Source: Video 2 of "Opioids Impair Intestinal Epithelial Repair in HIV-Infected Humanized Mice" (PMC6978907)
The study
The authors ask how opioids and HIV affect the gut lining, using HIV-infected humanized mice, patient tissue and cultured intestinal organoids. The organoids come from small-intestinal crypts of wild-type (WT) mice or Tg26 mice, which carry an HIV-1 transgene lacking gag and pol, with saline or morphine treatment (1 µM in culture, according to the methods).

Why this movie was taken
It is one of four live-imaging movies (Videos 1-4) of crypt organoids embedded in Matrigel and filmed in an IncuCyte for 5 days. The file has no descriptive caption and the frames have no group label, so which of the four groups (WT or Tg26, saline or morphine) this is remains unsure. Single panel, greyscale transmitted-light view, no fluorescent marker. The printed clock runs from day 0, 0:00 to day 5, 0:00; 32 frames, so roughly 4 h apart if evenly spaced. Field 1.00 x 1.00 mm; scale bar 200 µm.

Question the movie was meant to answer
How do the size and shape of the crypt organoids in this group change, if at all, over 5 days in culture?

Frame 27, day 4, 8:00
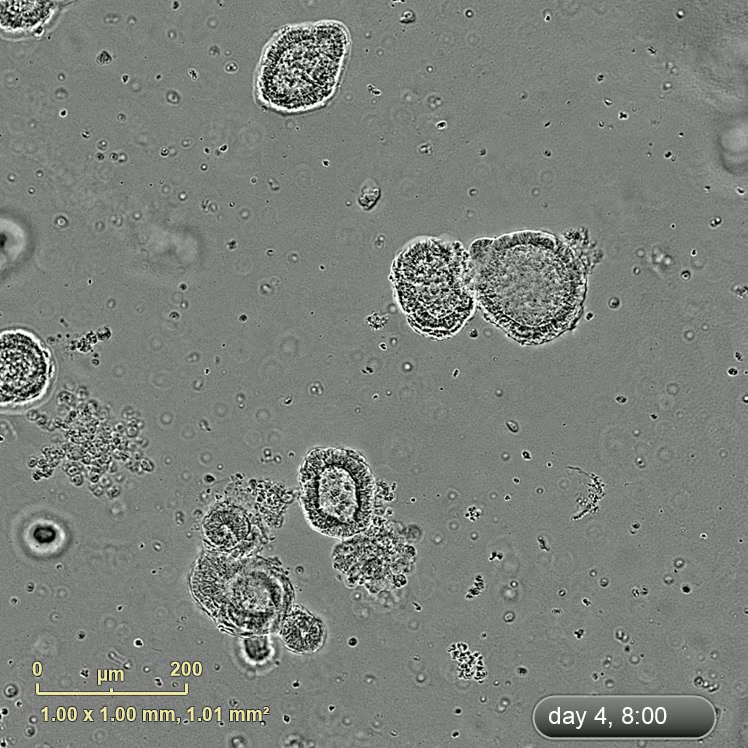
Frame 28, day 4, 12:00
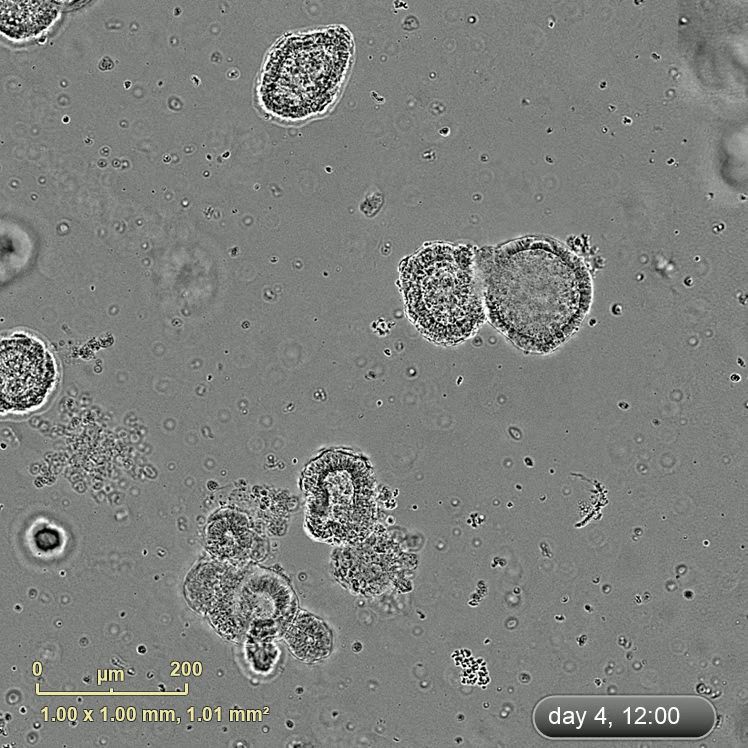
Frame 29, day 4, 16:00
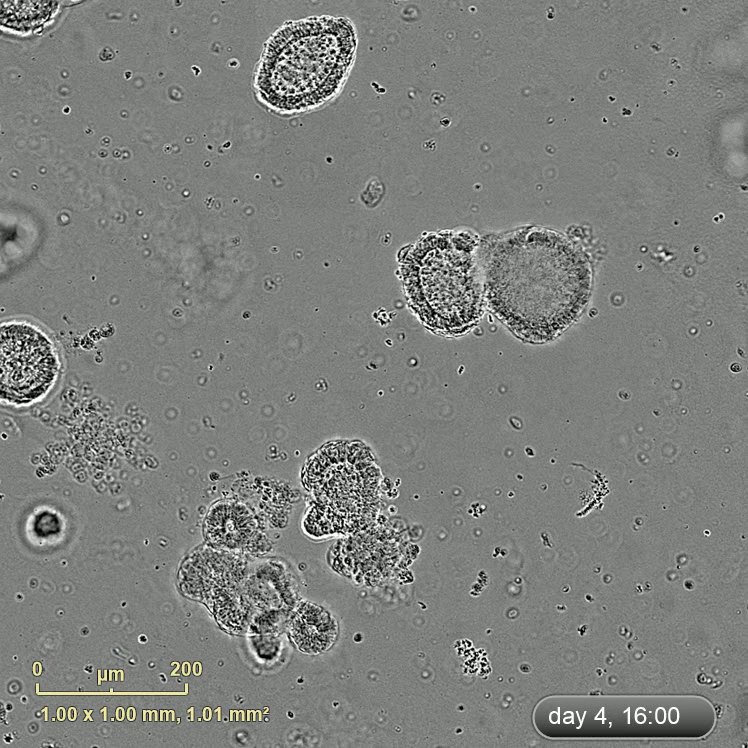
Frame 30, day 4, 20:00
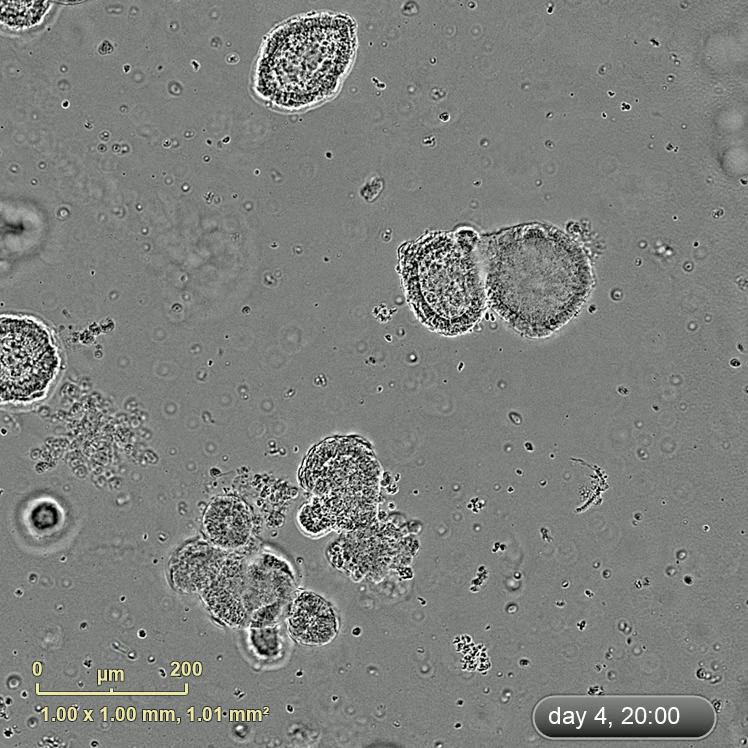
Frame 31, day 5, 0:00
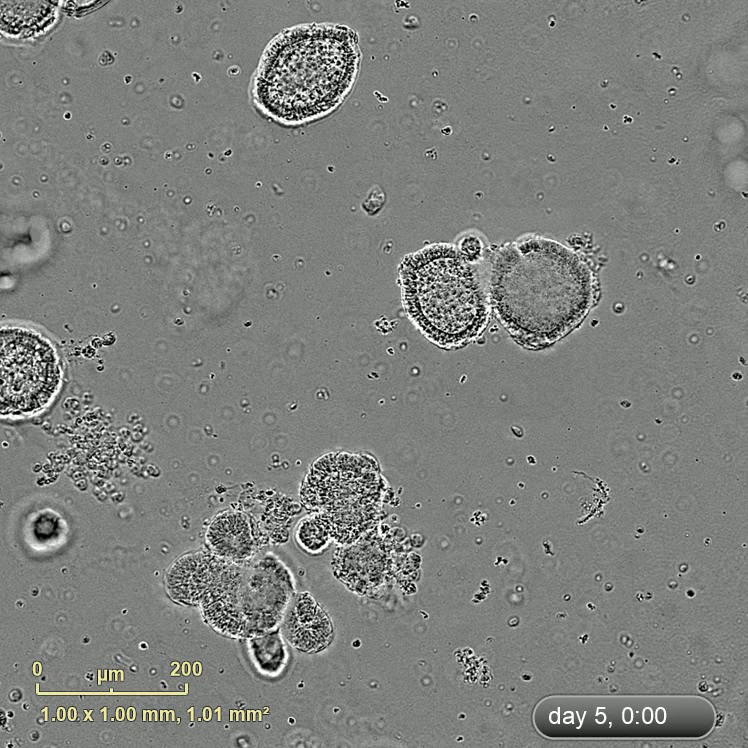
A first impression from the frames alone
A smooth inflated cyst folds within about 4 h and pinches out a side bud about 48-50 µm wide. Seen: on day 4, 8:00 the lobe is a smooth oval with its largest clear lumen (about 75 µm long) and slightly thinned end walls. One frame later the lumen is arch-shaped and a notch indents one side. By 16:00 a rounded lobe stands behind the notch, and by day 5 it is nearly a sphere on a narrow junction, although body length barely changes after 12:00. Inference: a 50 µm domain appearing in at most 8 h is faster than division alone would easily build, so existing wall was probably remodelled by apical constriction, buckling or a sudden fluid loss after peak inflation. Established: falling lumen volume is reported to help crypts bud. The unusual part is the order, peak inflation directly before folding, in a well where most cysts never bud.

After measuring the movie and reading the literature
Gut organoid buds quickly after its cavity swells
In one mouse gut organoid, a smooth hollow ball swelled for about a day and then, within 4 to 8 hours, formed a side bud about 50 µm wide, which looks like the normal, already described way these organoids make crypts.

What could not be tested comes first: lumen volume, wall forces, cell types and depth are invisible in this single bright-field plane taken every 4 h, so no cause is shown.

The event itself is real. A hollow, thick-walled lobe grows smoothly until day 4, 8:00, its visible cavity rising from 932 to 2865 µm² between frames 22 and 27. At the next frame the cavity is arched and the side slightly indented; by outline alone this is borderline against tracing error. By frame 29, 8 h after the smooth stage, the bud is unmistakable, and by day 5 it is 48 µm wide on a neck that has narrowed from 54 to 38 µm. The gel beside the lobe was featureless beforehand and field sharpness was steady. A bud hidden above or below the lobe is not fully excluded.

Two parts of the original reading fail. The outline kept growing, by 24% from frame 27 to 31, so the bud cannot be assigned to remodelling alone. And no wall thinning was measurable. Sudden fluid loss is not shown: the smaller cavity at frame 28 may be partly covered by the fold, and later it cannot be traced.

The count speaks against a rule. Of 3 cysts in this well with a large clear cavity, only this one folded. The right-hand cyst had a larger cavity, lost it from view by frame 24 and stayed unbudded; the top cyst went on inflating to the end. Quick budding itself is common: 5 selected organoids in Videos 1, 3 and 4 bud over a few frames by eye, though an automatic contour measure confirmed early notching only in Video 1. None of the 5 clearly shows a cavity peak just before the fold.

In the source paper, Figure 5A by layout places this movie as wild-type with morphine, and its day-5 panel shows this same lobe. The paper plots area and the percentage of villus-forming organoids; the passages read give no timing. Figure 6 and the supplementary table add nothing on this.

The nearest known work, PMC11999871, reports that mouse intestinal organoids go from bulged to budded, need a fall in lumen volume at the onset, and close their crypts within 20 minutes. A fold within 4-8 h sampling fits that, and nothing established here goes beyond it. I judge ordinary crypt budding about 85% likely for this one lobe. A swelling threshold in morphine-exposed cysts remains possible but rests on one event.

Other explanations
1. Separate cyst arriving from another plane. Against: gel beside the site empty in frames 20-27, notch grows out of the lobe's contour. For: single plane; a body directly beneath cannot be excluded, and the gel strip was not drift-corrected. About 6%.

2. Bud already present above or below focus and rotated into view. For: the view changes from a section with lumen (27) to a surface-like texture (29). Against: graded notch and neck narrowing. About 9%; it would make the apparent speed too high.

3. Growth alone versus remodelling (both are forms of budding, so not given a separate share). Outline gained 24% in 16 h; not separable here.

4. Sudden fluid loss as trigger. For: smaller visible lumen at 28. Against: outline area does not dip, and the right-hand cyst lost its visible lumen without budding. Untested.

5. Morphine effect. Not supported: one event, one well; budding occurs in the saline movies too.

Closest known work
PMC11999871 (opened, passages) is nearest: mouse intestinal organoids switch from bulged to budded; lumen volume reduction at onset is required; 60% osmotic deflation drives fast budding; closure within 20 min. Same: a bulged wall around a wide lumen folds quickly. Different: 3D volumes, myosin and perturbations there; one plane every 4 h and one late event in a WT-morphine well here. Left as new: nothing established.

PMC12164025 (opened): commentary on that work, snap-through of 20-30 min.

PMC9388485 (opened, passages): light-sheet imaging of budding organoids and enterocysts; passages read do not state an inflation-then-fold order.

PMC7644937 (opened, passages): review of crypt-villus morphogenesis.

PMC9858500 (listing only, not opened): curvature directs crypt formation.

A remembered inflation-collapse paper was searched by title and not returned; not used as evidence.

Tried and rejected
- Automatic segmentation failed on the target, which touches debris (no object returned), so it was hand-traced; the a check version was too loose and followed the wrong object in Video 4.
- Automatic solidity as a bud detector: in Video 1 it fell with the buds (0.958 at frame 24, 0.917 at 25, 0.789 at 27), but it missed the first notch seen by eye in Video 4 (0.941 at 18, 0.954 at 19; below 0.9 only from 23) and Video 3 top (0.96 at 19-20; 0.90 at 27), because the bright halo is included. Timing there rests on eye.
- Peak-then-fold elsewhere: Video 4 centre shows a lumen at frames 13-15 and a bulge at 16, with no clear lumen peak; not counted as a repeat.
- Debris registration scored 0.17-0.23 before frame 27 and 0.40-0.53 after: display only.
- The 'empty gel' control patch was not empty (SD 8.7-32.7): dropped.
- Wall thickness at the bud site, 25-27 µm, lies within other directions: no pre-marked spot.

